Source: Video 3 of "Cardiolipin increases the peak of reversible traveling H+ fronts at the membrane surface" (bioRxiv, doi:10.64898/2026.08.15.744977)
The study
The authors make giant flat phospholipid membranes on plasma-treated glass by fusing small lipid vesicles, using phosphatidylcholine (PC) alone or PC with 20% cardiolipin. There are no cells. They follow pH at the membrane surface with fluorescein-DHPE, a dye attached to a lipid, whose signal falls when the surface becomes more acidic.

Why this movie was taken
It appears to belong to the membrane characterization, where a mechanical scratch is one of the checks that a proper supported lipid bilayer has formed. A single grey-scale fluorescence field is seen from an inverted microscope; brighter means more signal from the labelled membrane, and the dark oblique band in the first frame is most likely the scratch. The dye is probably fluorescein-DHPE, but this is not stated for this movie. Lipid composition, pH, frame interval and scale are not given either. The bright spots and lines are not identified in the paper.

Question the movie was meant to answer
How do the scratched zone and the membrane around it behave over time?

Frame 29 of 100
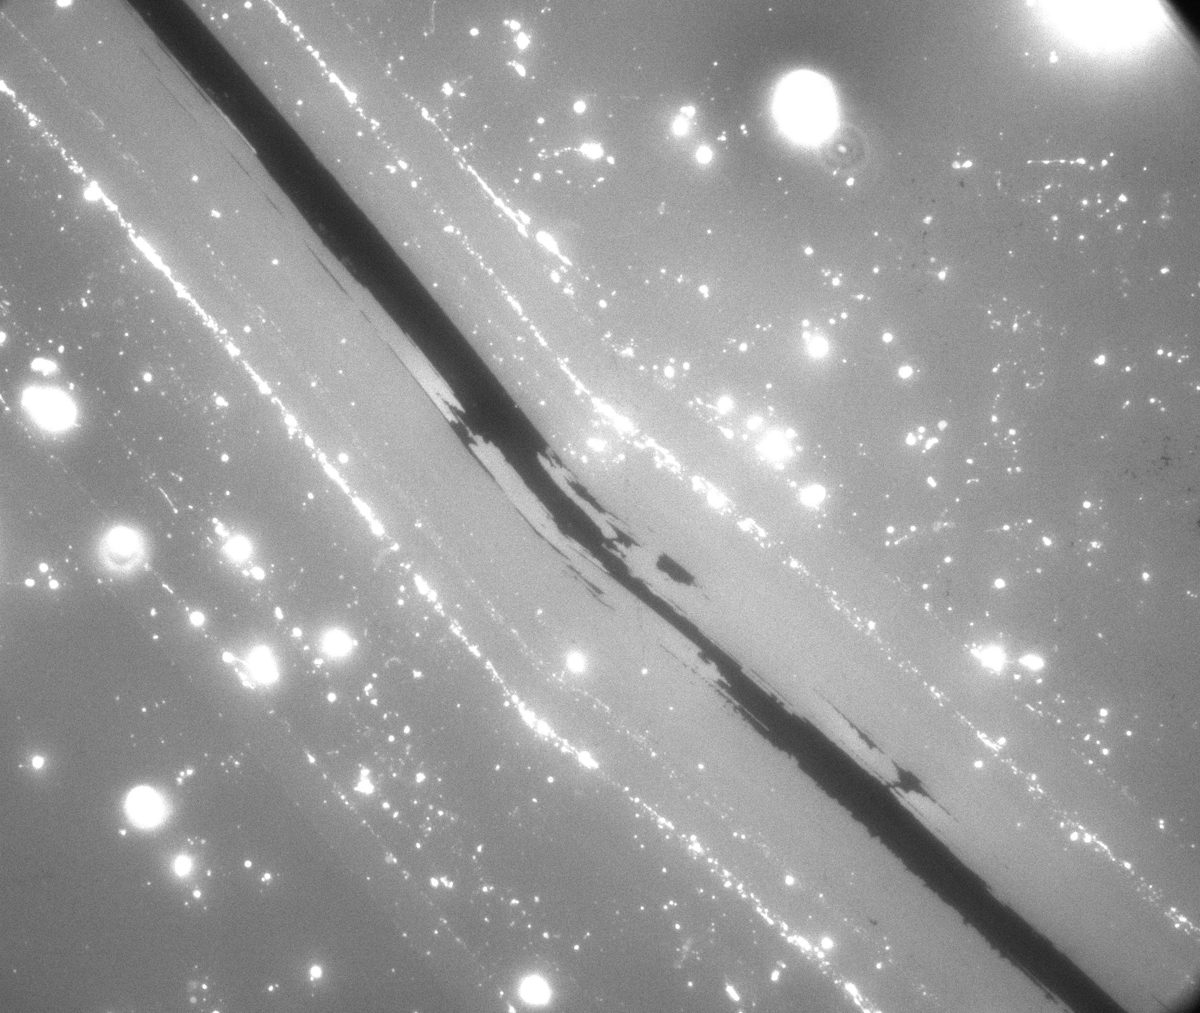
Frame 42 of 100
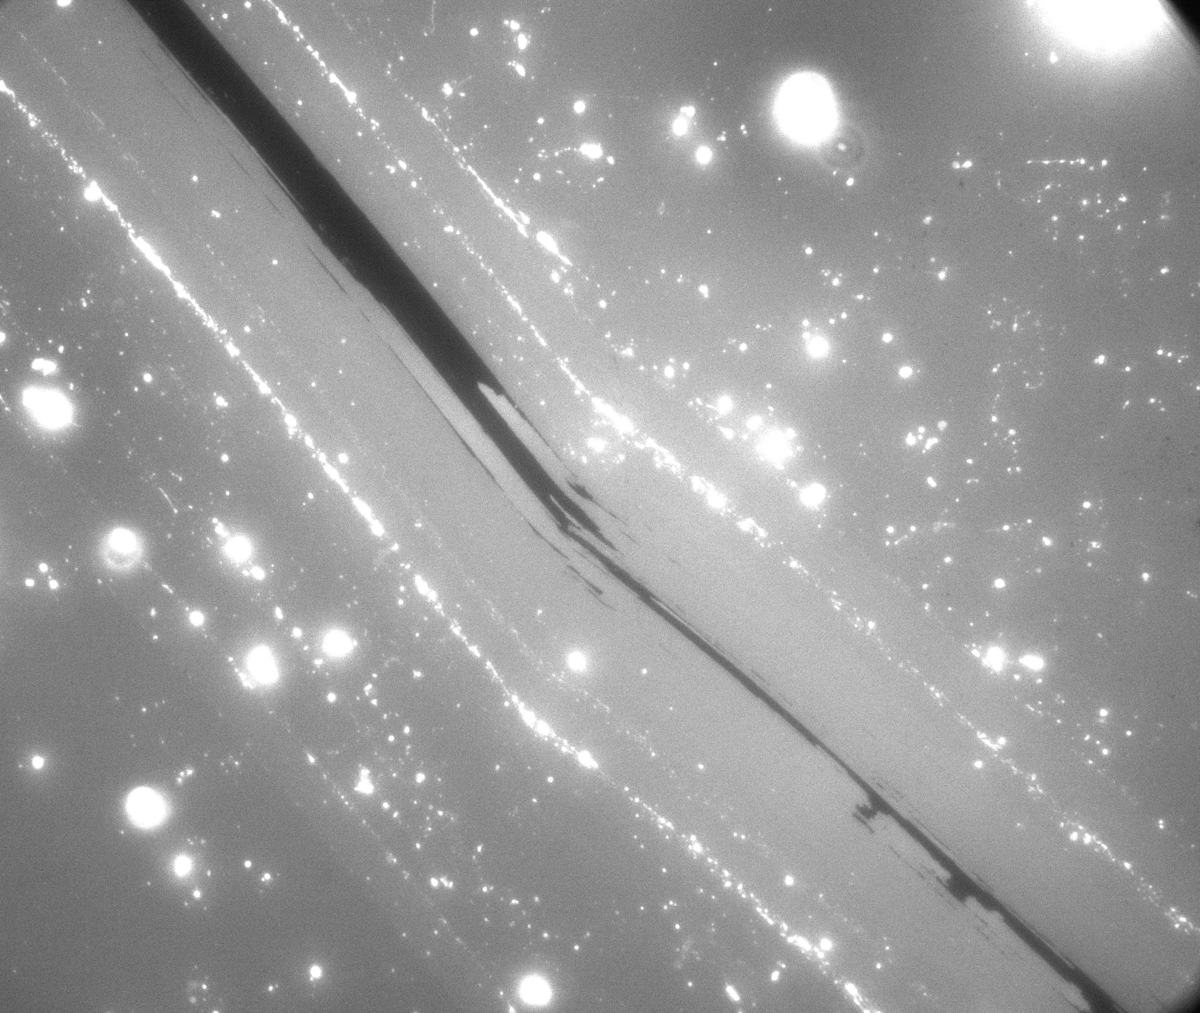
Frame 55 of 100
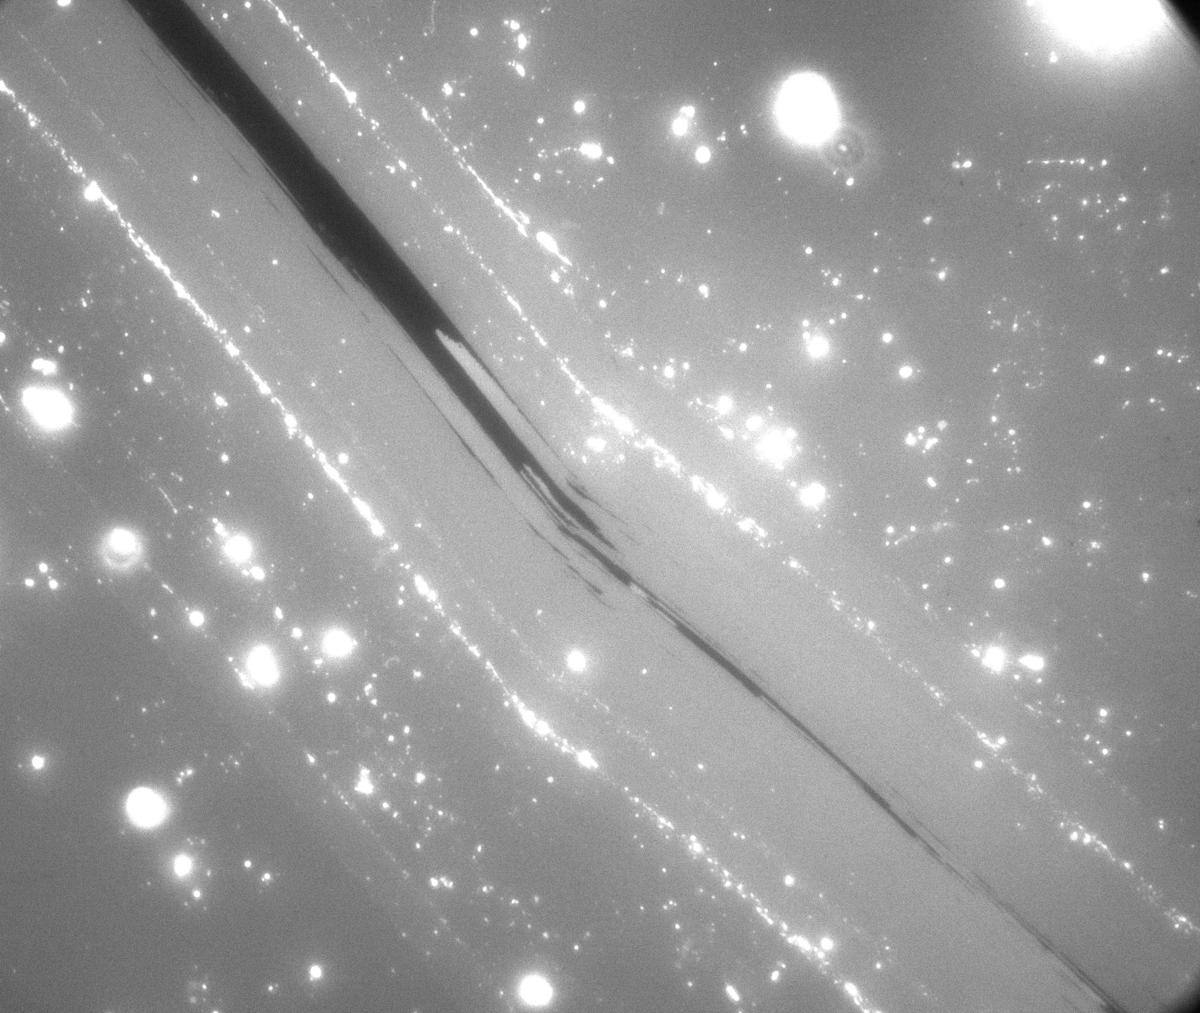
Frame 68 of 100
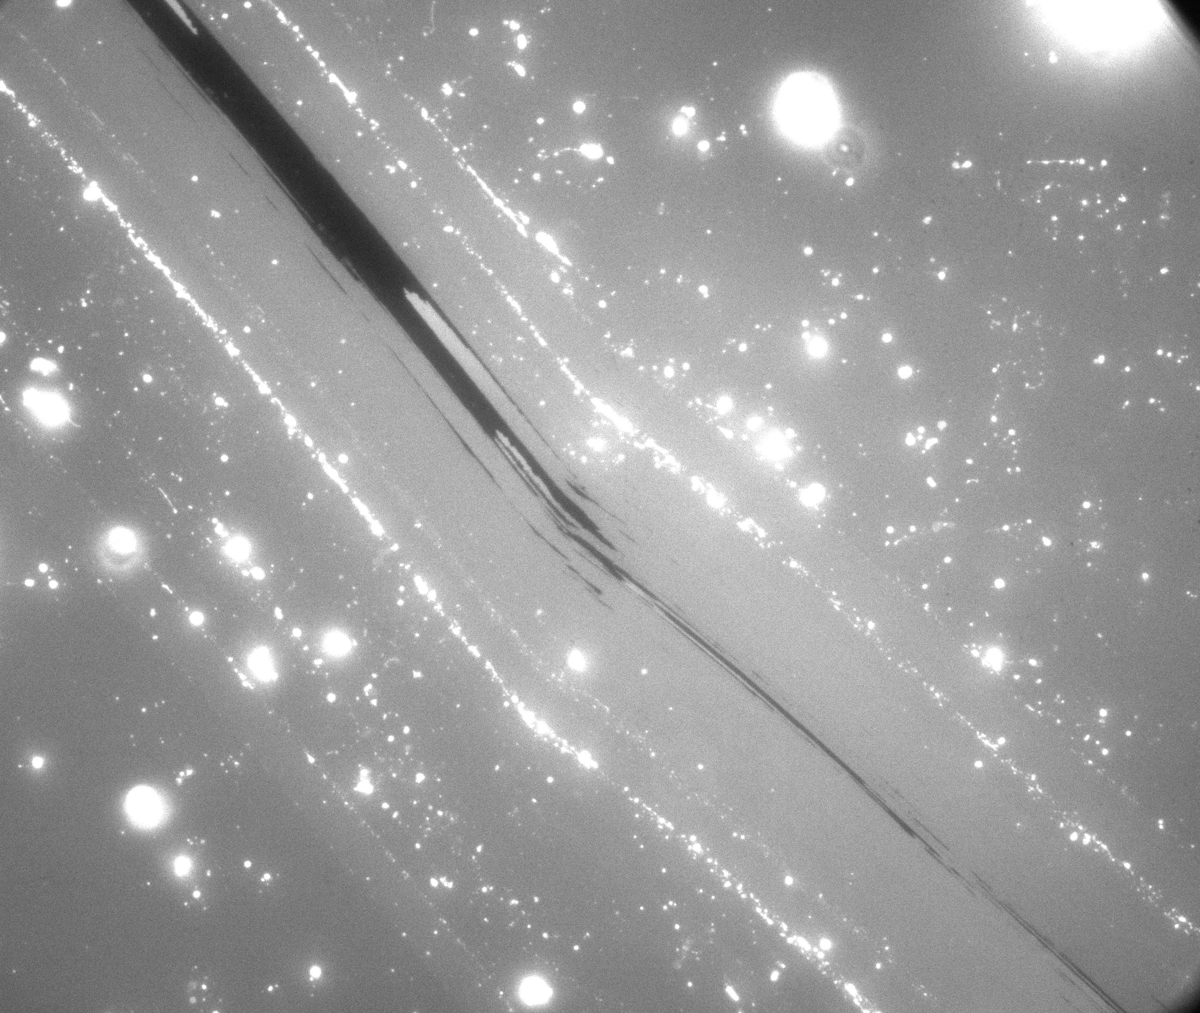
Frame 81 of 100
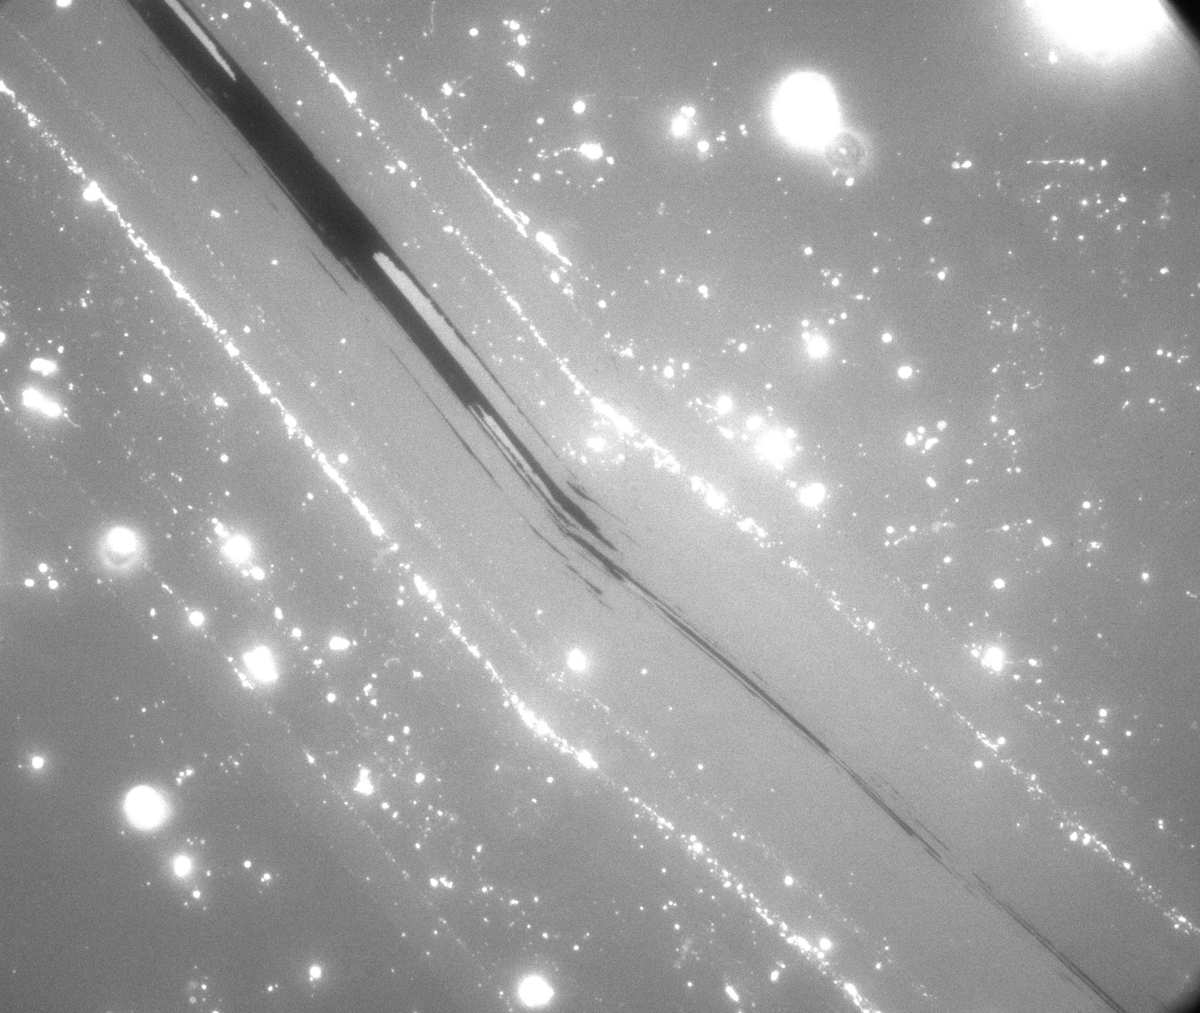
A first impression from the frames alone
Newly spread membrane is brighter than the older sheet and later fades toward it. Seen: the lance-shaped strip laid down near the bend around frames 29-37 is clearly brighter than the neighbouring sheet and becomes hard to distinguish later; the later tongue is also bright. Inference, several options: stretched or dilute membrane with less self-quenching; less bleached lipid; enrichment of the labelled lipid at a moving edge; or a less acidic surface over freshly exposed glass. The last matters to the study because the probable dye reports surface pH, so glass history could bias the pH reading. The fading fits lateral mixing or bleaching better than a lasting second bilayer.

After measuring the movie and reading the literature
Some late-healing membrane tongues are temporarily brighter
In one movie of a scratched artificial membrane closing over bare glass, three late, narrow tongues near and before the bend were up to about 20-27% brighter than older membrane beside them, and the two followed long enough faded toward it, but most refilled membrane was not brighter; the cause is untested.

Not shown: the cause. No movie of this paper has a second dye, a dye-density series, lifetimes or a pH change during healing. Also against the finding as written: most refilled membrane is not brighter. In a tile count, 1 of 146 early tiles (filled in frames 3-20) and 24 of 109 late tiles exceed nearby old sheet by more than 5%. The bright ones cluster before and around the bend, 17 of 31 late tiles there against 7 of 78 beyond it.

What is seen: after broad fronts close most of the scratch, membrane creeps lengthwise along the remaining trench. Three late tongues examined by hand are all brighter than their neighbours. The lance-shaped strip is 1.23 times the adjacent old sheet at frames 32-33 and 1.02 times at frames 88-95. The next tongue is 1.19 times at frames 61-64 and 1.04 at the end; farther along it is about 1.20, then 1.12. A third, from the top edge, reaches 1.26 in the last frame, too late to see it fade. Old-to-old controls give 0.94-1.02. Drift is below a pixel, and the strips sampled are not saturated. Stray light is weaker beside a dark gap, so it cannot create the excess, though it may hide a small one in the early fills.

In the long tongue the excess moves with the tip and falls off toward the base. Transport toward the tip fits it better than fading in place in every variant tried, and fading is slower farther from the base. But this is one tongue, in which position and time of filling go together. The other strip fits diffusion or in-place decay about equally, with a different diffusion coefficient, and its total excess is not conserved.

The likeliest reading, about 45%, is a known one: head-labelled lipid gathers at the loosely packed edge of a spreading bilayer, as reported for another dye in PMC12657936, then redistributes. It does not explain why early fronts are not bright. Reduced self-quenching (PMC9986866) is a close rival. A real pH difference stays possible, because the probe is used near its pKa and the excess is commonest over glass left bare longest.

The paper uses the movie only to show self-repair; none of its four figures shows refilled membrane. Two of two other movies lack a scratch. What remains new is the setting: scratch repair, with the probable pH dye. If the effect repeats, pH readings from late-healing tongues need caution; one movie does not establish how general it is.

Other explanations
(1) Stretched or dilute membrane with less self-quenching, about 22%. For: same place and relaxation; quenching of a labelled lipid in glass-supported bilayers is established (PMC9986866). Against: dye fraction not found; early fast fills not bright.

(2) Less acidic surface over exposed glass, about 12%. For: probe pKa 8.5-9.1 and recording at pH 9.2 make the dye pH-sensitive; excess is commoner over glass left bare longest (7/10 tiles filled in frames 63-92). Against: a fixed ageing time does not fit tongue B, but a rate that depends on how long glass was bare is not excluded.

(3) Less-bleached lipid, about 8%. For: the top-edge tongue comes from outside the view. Against: nearby old sheet changes by only a few per cent (far sheet 2-9%, edge sheet up to about 10%), and strip A and tongue B are fed from within view.

(4) Second bilayer, about 3%: the excess is far below a doubling and fades.

(5) Haze, lamp or display artefact, about 5%: same-frame neighbours and near-flat controls argue against it.

Other or mixed, about 5%.

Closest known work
Nearest: PMC12657936 (opened). Bilayers spreading on plasma-cleaned glass under a tension gradient; DOPE-Atto647, a bulky-headgroup label, localises to the spreading edge in single-phase membranes, and tracers show exponential profiles (citing Raedler et al., not opened). Same: spreading edge, labelled PE, fall-off behind the edge. Differs: fed from a lipid bead, another dye; no scratch repair or later fading in the passages read. Left as new: the setting (scratch repair with the probable pH dye), its restriction to some late tongues, and the fade.

PMC9986866 (opened): self-quenching of Texas Red-DHPE in supported bilayers; electrophoresis, not spreading.
PMC9953355 (opened): fluorescein-DHPE, about 1 mol%, as surface pH probe; no spreading.
PMC11869362 (opened): bilayer-formation fronts on silica; brightening attributed to evanescent-field optics.
PMC9097520 (opened): lipid patches on glass uniform within a sample.
PMC11427787 (not opened): quenching mechanism.

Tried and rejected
Halo subtraction: fits dark pixels (R2 0.83) but removes the old sheet's own light; its ratios (1.5-3) discarded. Gaussian widening of strip A: offset at its bound, integral falls. First transport fit hit its D limit; repeated. Tip exponent 0.80 depends on the start point. Smoothed-reference cohorts mix haze with age; replaced by local neighbours and tile counts. Window at (385,300) overran the tongue; replaced by its full profile. Automatic patch count: patches merged, only 2 measurable.

